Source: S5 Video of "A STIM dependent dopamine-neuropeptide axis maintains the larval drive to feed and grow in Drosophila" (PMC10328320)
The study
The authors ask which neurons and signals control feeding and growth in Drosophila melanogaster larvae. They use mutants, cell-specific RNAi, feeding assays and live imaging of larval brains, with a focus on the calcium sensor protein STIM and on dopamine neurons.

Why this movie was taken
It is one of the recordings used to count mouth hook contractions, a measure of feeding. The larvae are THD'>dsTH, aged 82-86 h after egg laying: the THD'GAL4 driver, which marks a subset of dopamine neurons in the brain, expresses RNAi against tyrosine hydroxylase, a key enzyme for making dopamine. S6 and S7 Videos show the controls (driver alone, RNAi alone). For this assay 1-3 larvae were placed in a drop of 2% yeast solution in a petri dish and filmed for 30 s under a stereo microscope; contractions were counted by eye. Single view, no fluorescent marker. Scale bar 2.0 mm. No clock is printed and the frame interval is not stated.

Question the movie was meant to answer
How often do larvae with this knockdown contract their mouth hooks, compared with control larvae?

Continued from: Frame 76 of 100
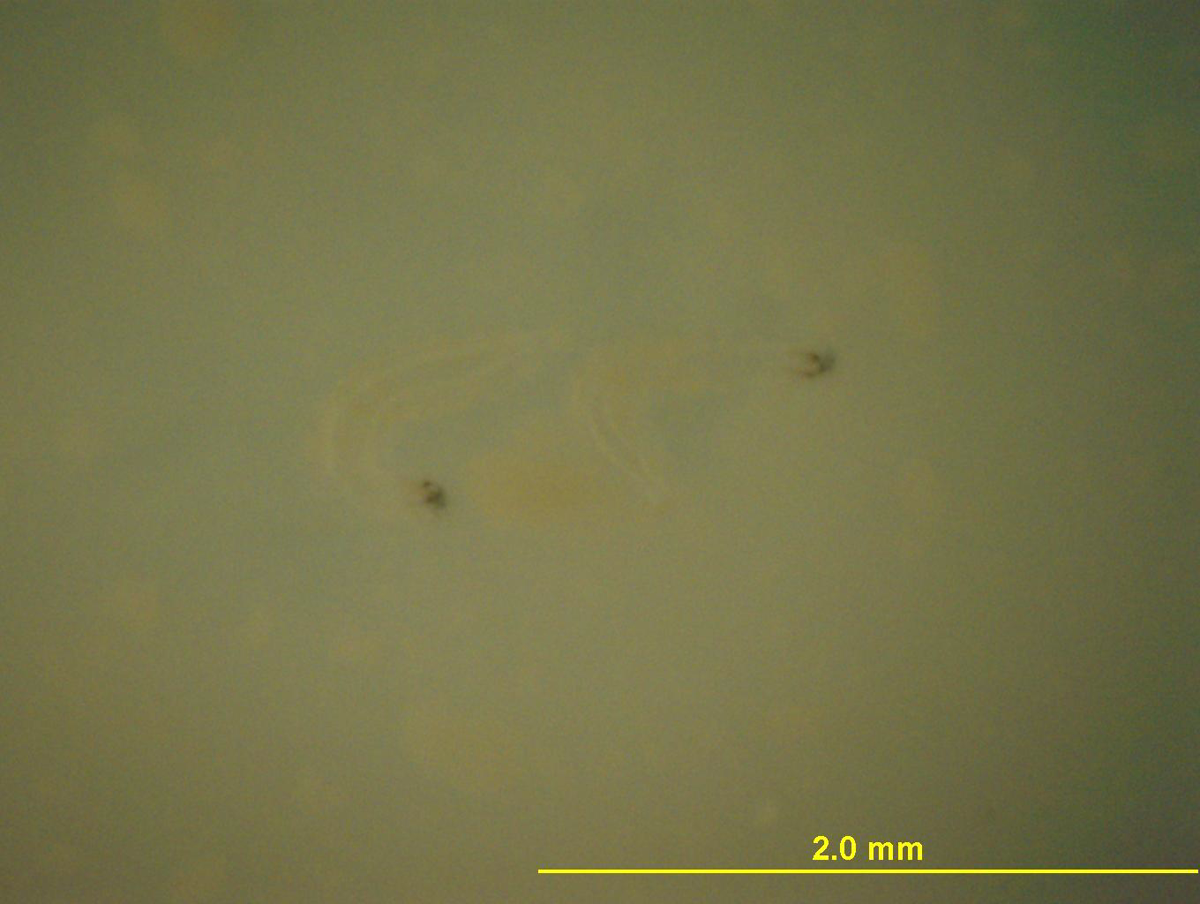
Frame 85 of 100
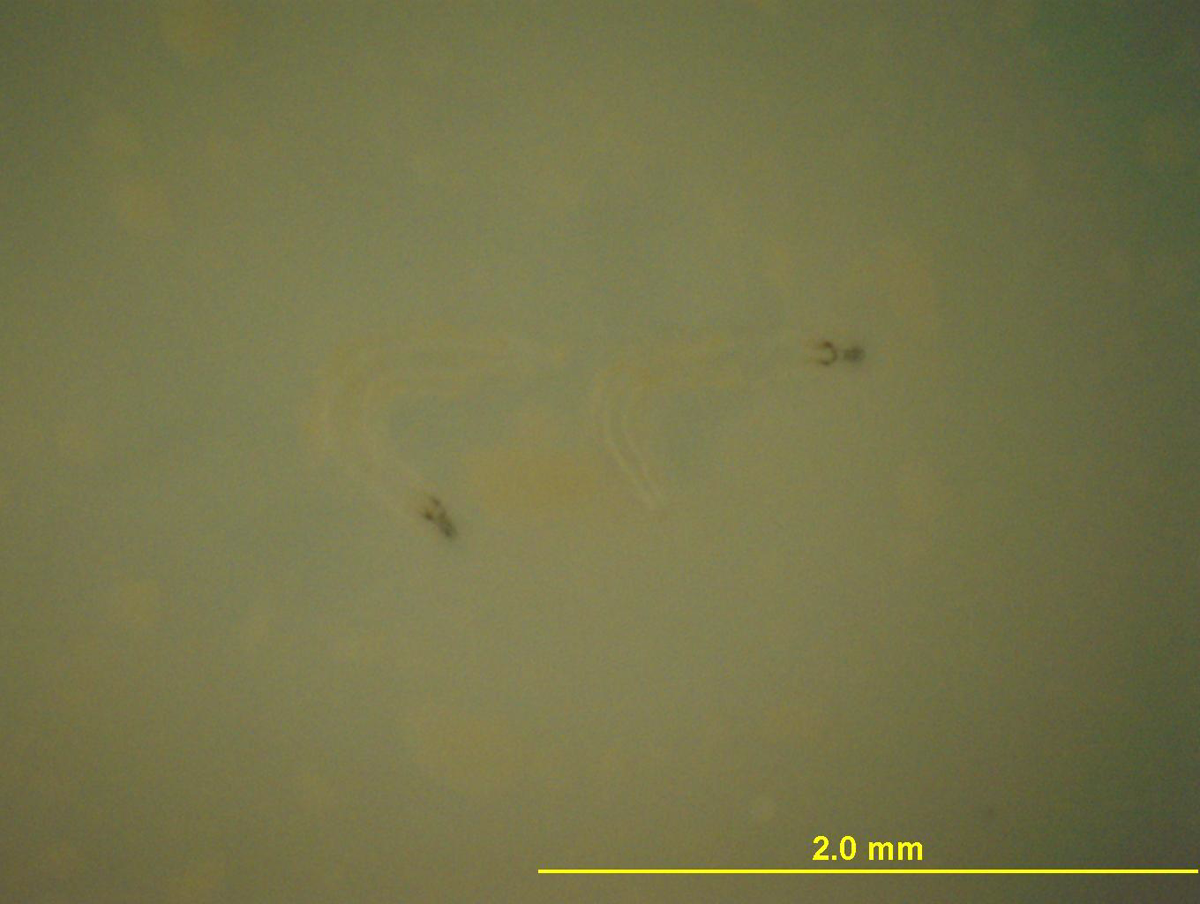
The feeding circuit is cycling in both knockdown larvae, and each completes the retraction left open at frame 76. The neighbour's hooks protract by frame 79, lengthening the skeleton from about 0.10 to 0.17 mm. The skeleton then shortens to roughly 0.12 mm by frames 82-83 and is long again at 85. In that second cycle, the rear fork moves about 0.1 mm toward the hook end before the hooks reach onward. That fits hooks gripping or dragging while the head is drawn over them, and then a new reach. Its tail tip stays put as the trunk shifts headward at the bend, so the front segments are stretching.

The first larva stays compact through frame 79, then swings its head about 30-40 degrees outward by 81, probably as the inner body-wall muscles relax. Its skeleton looks longer then, compact at 83 and long at 85, about 0.15 mm. This is a probable second stroke, though a pitching head could mimic it. If 100 frames span 30 s, these cycles last about 1-2 s, unless faster strokes were missed.

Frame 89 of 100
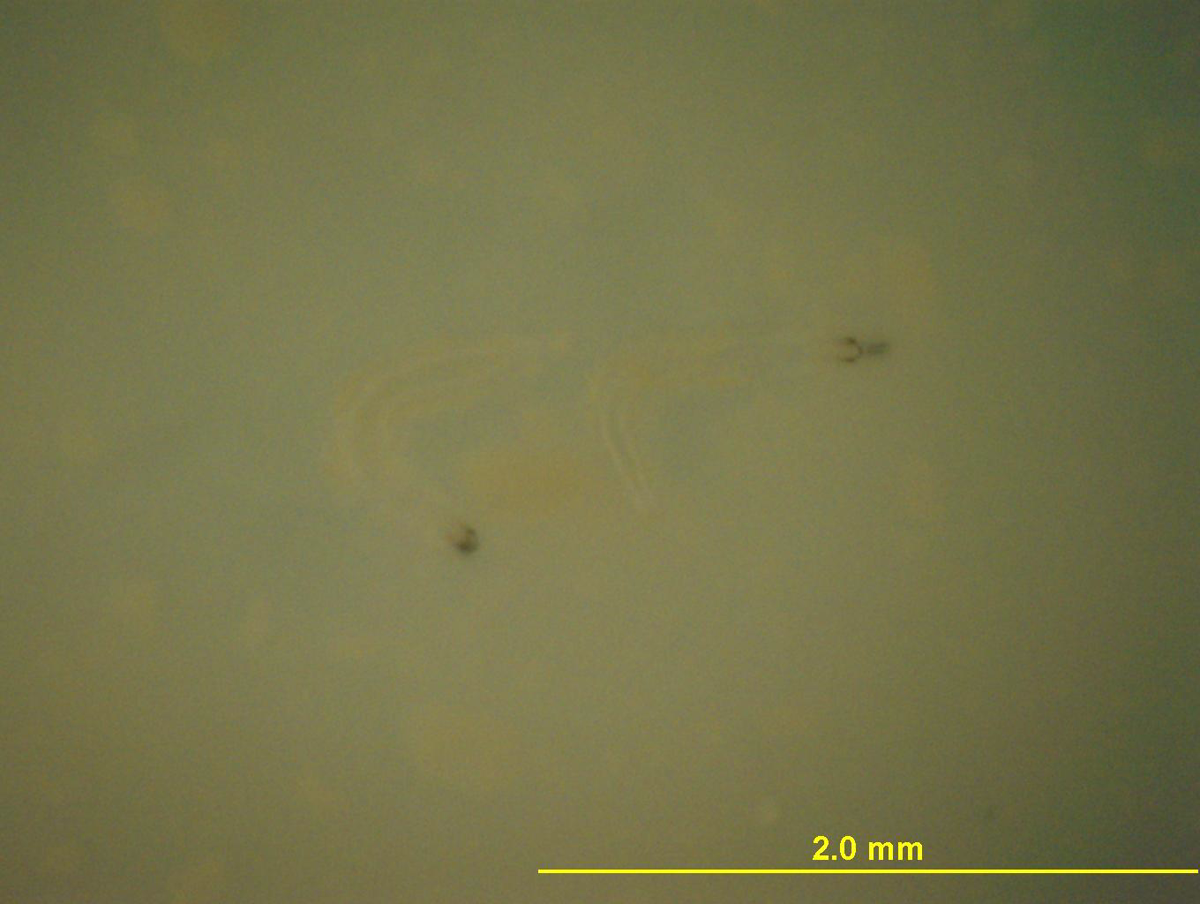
The first larva makes a probable retraction half-stroke at the end of a forward reach. Its skeleton stays long through frame 87 while the hook end advances about 0.08 mm and blurs, perhaps tipping out of focus. By frame 88 the rear fork has closed up on a nearly stationary hook end, and the skeleton shortens from about 0.16 to 0.09 mm. Flexed hooks anchored in food or on the dish while the head is drawn over them would give this order, though a downward nod could too. The outer bend of the trunk follows by roughly 0.07 mm, mainly after frame 87, so body-wall muscles are bringing the body up behind the head. The skeleton is still compact at frame 89, so the cycle stays open.

The neighbour's head creeps forward about 0.08 mm with its skeleton still long and its tail nearly still. Its front segments are therefore probably extending, and I would count no stroke. The two larvae are again out of step, which supports independent rhythms, each alternating with reaching.

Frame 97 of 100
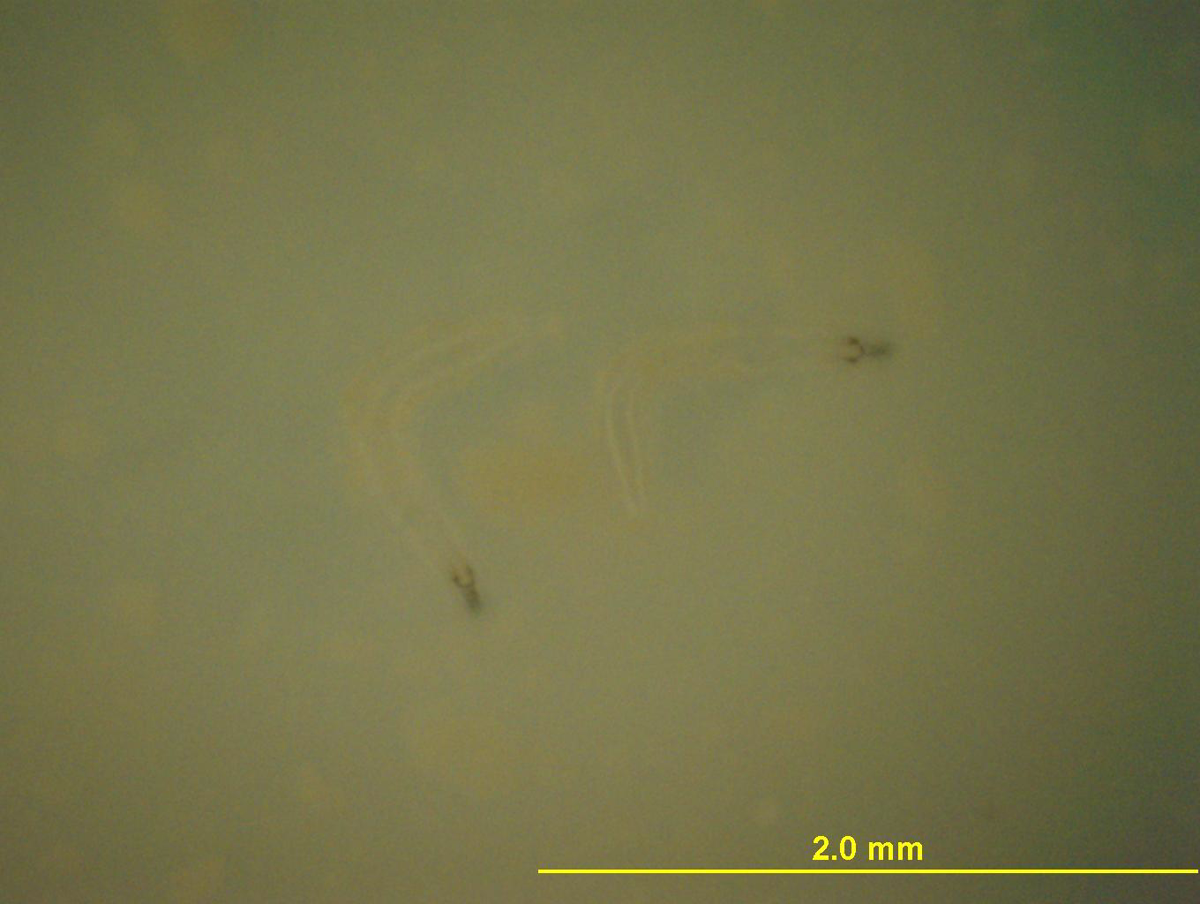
The feeding circuit closes the first larva's open cycle and then drives another probable stroke. Its skeleton stays compact at frame 90, reaches about 0.15 mm at 92, is compact at 93-94, and lengthens again through 96-97. Retraction is quicker than the second protraction: between frames 92 and 93 the fork moves slightly forward while the hook end slips back a little, which favours hook flexion, though nodding is not excluded. If 100 frames span 30 s, successive protractions are about 1.5 s apart, unless strokes were missed.

The hook end finishes about 0.18 mm farther forward as the trunk's rounded bend opens into a wider angle. Body-wall muscles are therefore extending the front segments, so feeding and reaching overlap.

The neighbour draws its head back about 0.05 mm by frame 92 and regains that position by 96. Its skeleton shortens only slightly, so whole-head movement is more likely than a countable stroke. Both circuits work, but only the controls can show whether the knockdown slows them.

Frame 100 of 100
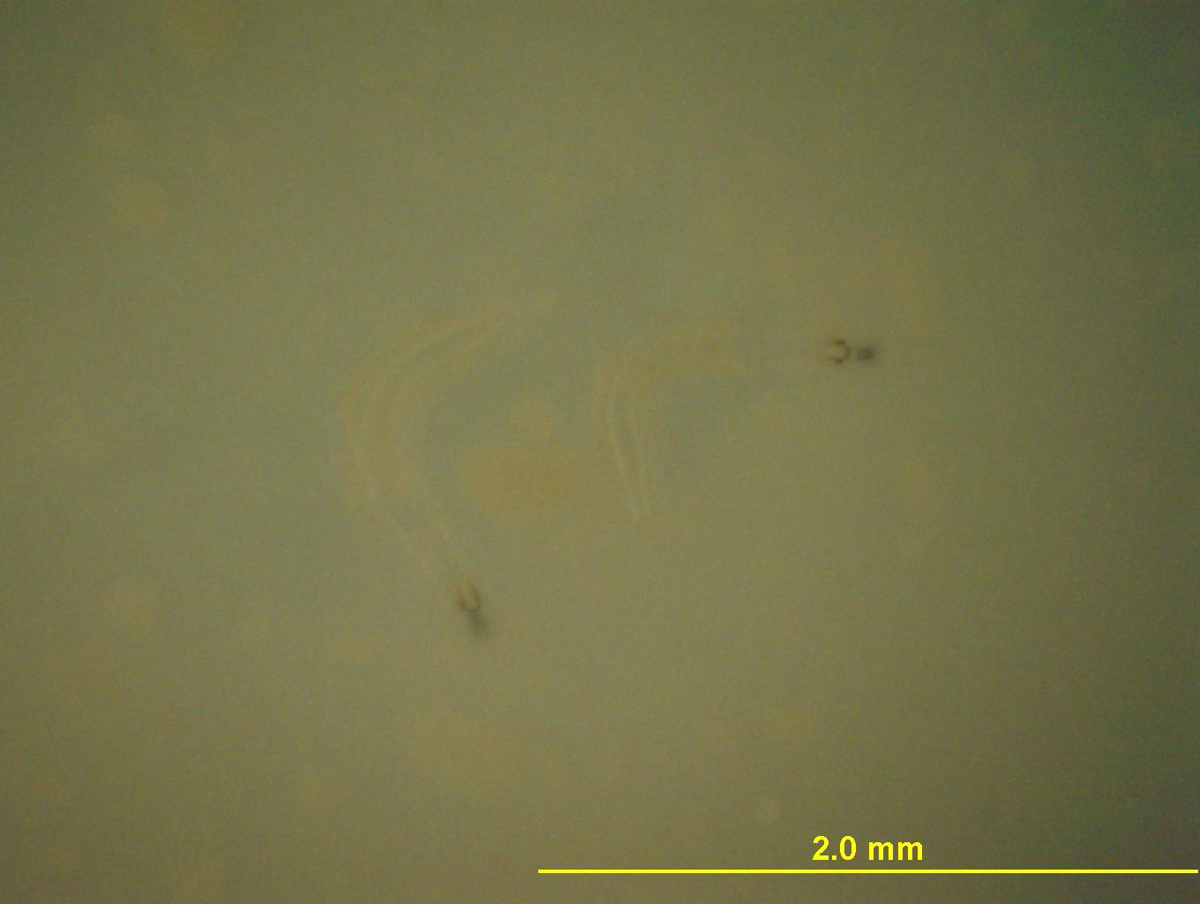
Both knockdown larvae end the recording moving their heads, with no complete feeding stroke in either. The first larva reaches on: its head advances about 0.07 mm, mostly by frame 99, then holds, while its tail end, though faint, drifts slightly away from the head. Body-wall muscles are probably relaxing along the inner curve and lengthening the front segments. Its skeleton stays long in every frame, so the hooks seem to remain protracted.

The neighbour draws its head back about 0.05 mm, mainly between frames 99 and 100. Its rear fork and front piece move back together and stay separate, which favours whole-head withdrawal over hook flexion, as at frame 92, so I would not count it.

Across the movie, reduced tyrosine hydroxylase leaves both hook strokes and steering possible, with strokes coming in bouts separated by reaches and pauses. That patterning might lower a 30 s count, but it is not peculiar to the knockdown: the RNAi-alone control also sweeps its head with few strokes at first and then feeds in a steady run. A dopamine effect on feeding rate needs counts from many larvae.

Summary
A larva feeds when motor neurons in the subesophageal zone make muscles protract and retract the hard mouth hooks; body-wall muscles aim the head. Dopamine's role in this rhythm is debated: dopamine neurons can raise feeding after food odours (PMC6076267), but lowering dopamine in mature larvae did not change feeding in one study, where the defect came from embryonic loss (PMC3364880). Both larvae, with tyrosine hydroxylase targeted by RNAi in THD' neurons, kept both motor systems working. Times assume 100 frames span 30 s.

In the first third (0-10 s), the more sharply bent larva made several probable strokes, while its neighbour mostly held its skeleton long and swept its head. From about 10 to 14 s the first larva swung its head across to the opposite side and its neighbour bent more deeply, with few clear strokes. From 14 to 17 s the neighbour stroked about once a second, its fastest. The first larva then made a sweep of about 110 degrees (18-19 s). From 17 to 26 s the neighbour's strokes came about 2-3 s apart, with hooks sometimes held compact. The first larva stroked again until about 29 s. The final frames show reaching and head withdrawal. Neither larva crawled away.

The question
The movie answers this partly. Contractions persist in the knockdown: the neighbour's are clearest at frames 52-54, 63-72 and 73-85, the first larva's at frames 4-16 and 81-97. One rule for shortening and re-lengthening of the skeleton, applied with a strict and a loose threshold, gives about 9-13 cycles for the first larva and 6-10 for its neighbour in 100 frames. It gives 13-16 in the driver-alone control (S6) and 10-12 in the RNAi-alone control (S7). If 100 frames span 30 s, that is about 12-26 per minute in the knockdown and 20-32 in the controls. The knockdown counts tend to be lower, but they overlap, with two larvae against one of each control. Head nods also shorten the skeleton. Most strokes unfold smoothly over several frames, so few are likely to have been missed. Slowing is therefore suggested, not shown.

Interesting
1. Both larvae are small: traced along their curves at frame 100 they are about 1.2-1.4 mm long. The RNAi-alone control is about 1.5 mm, the driver-alone control about 2.3 mm, and wild-type larvae at 82-84 h (S3) more than 3 mm, each by its own scale bar. Knockdown alone therefore cannot explain the size; RNAi background, rearing or the choice of larvae may contribute. Staging by mouth hook teeth and anterior spiracles in all genotypes would separate growth from moulting.

2. Strokes come in bouts separated by reaches, sweeps and compact pauses (frames 57-61, 67-70). Dopamine loss might reduce bout initiation rather than stroke speed. This is a guess, and the RNAi-alone control also sweeps with few strokes for about 45 frames before a steady run, so bouts themselves look normal. Scoring bouts and within-bout intervals in many larvae would test it.

3. During many retractions the rear fork moves toward a nearly stationary hook end (frames 55-58, 63-67, 87-88): the hooks may anchor while the head is drawn forward. The neighbour also pulls its head back at intervals of about 6-10 frames, and late in the movie (frames 92 and 100) it does so with little hook flexion. Separate nerves serve the mouth hook and head-tilting muscles (PMC4529123), so the two rhythms could uncouple. My confidence is moderate, as nodding is possible. Side-view filming with dyed yeast would show which strokes anchor and which ingest.

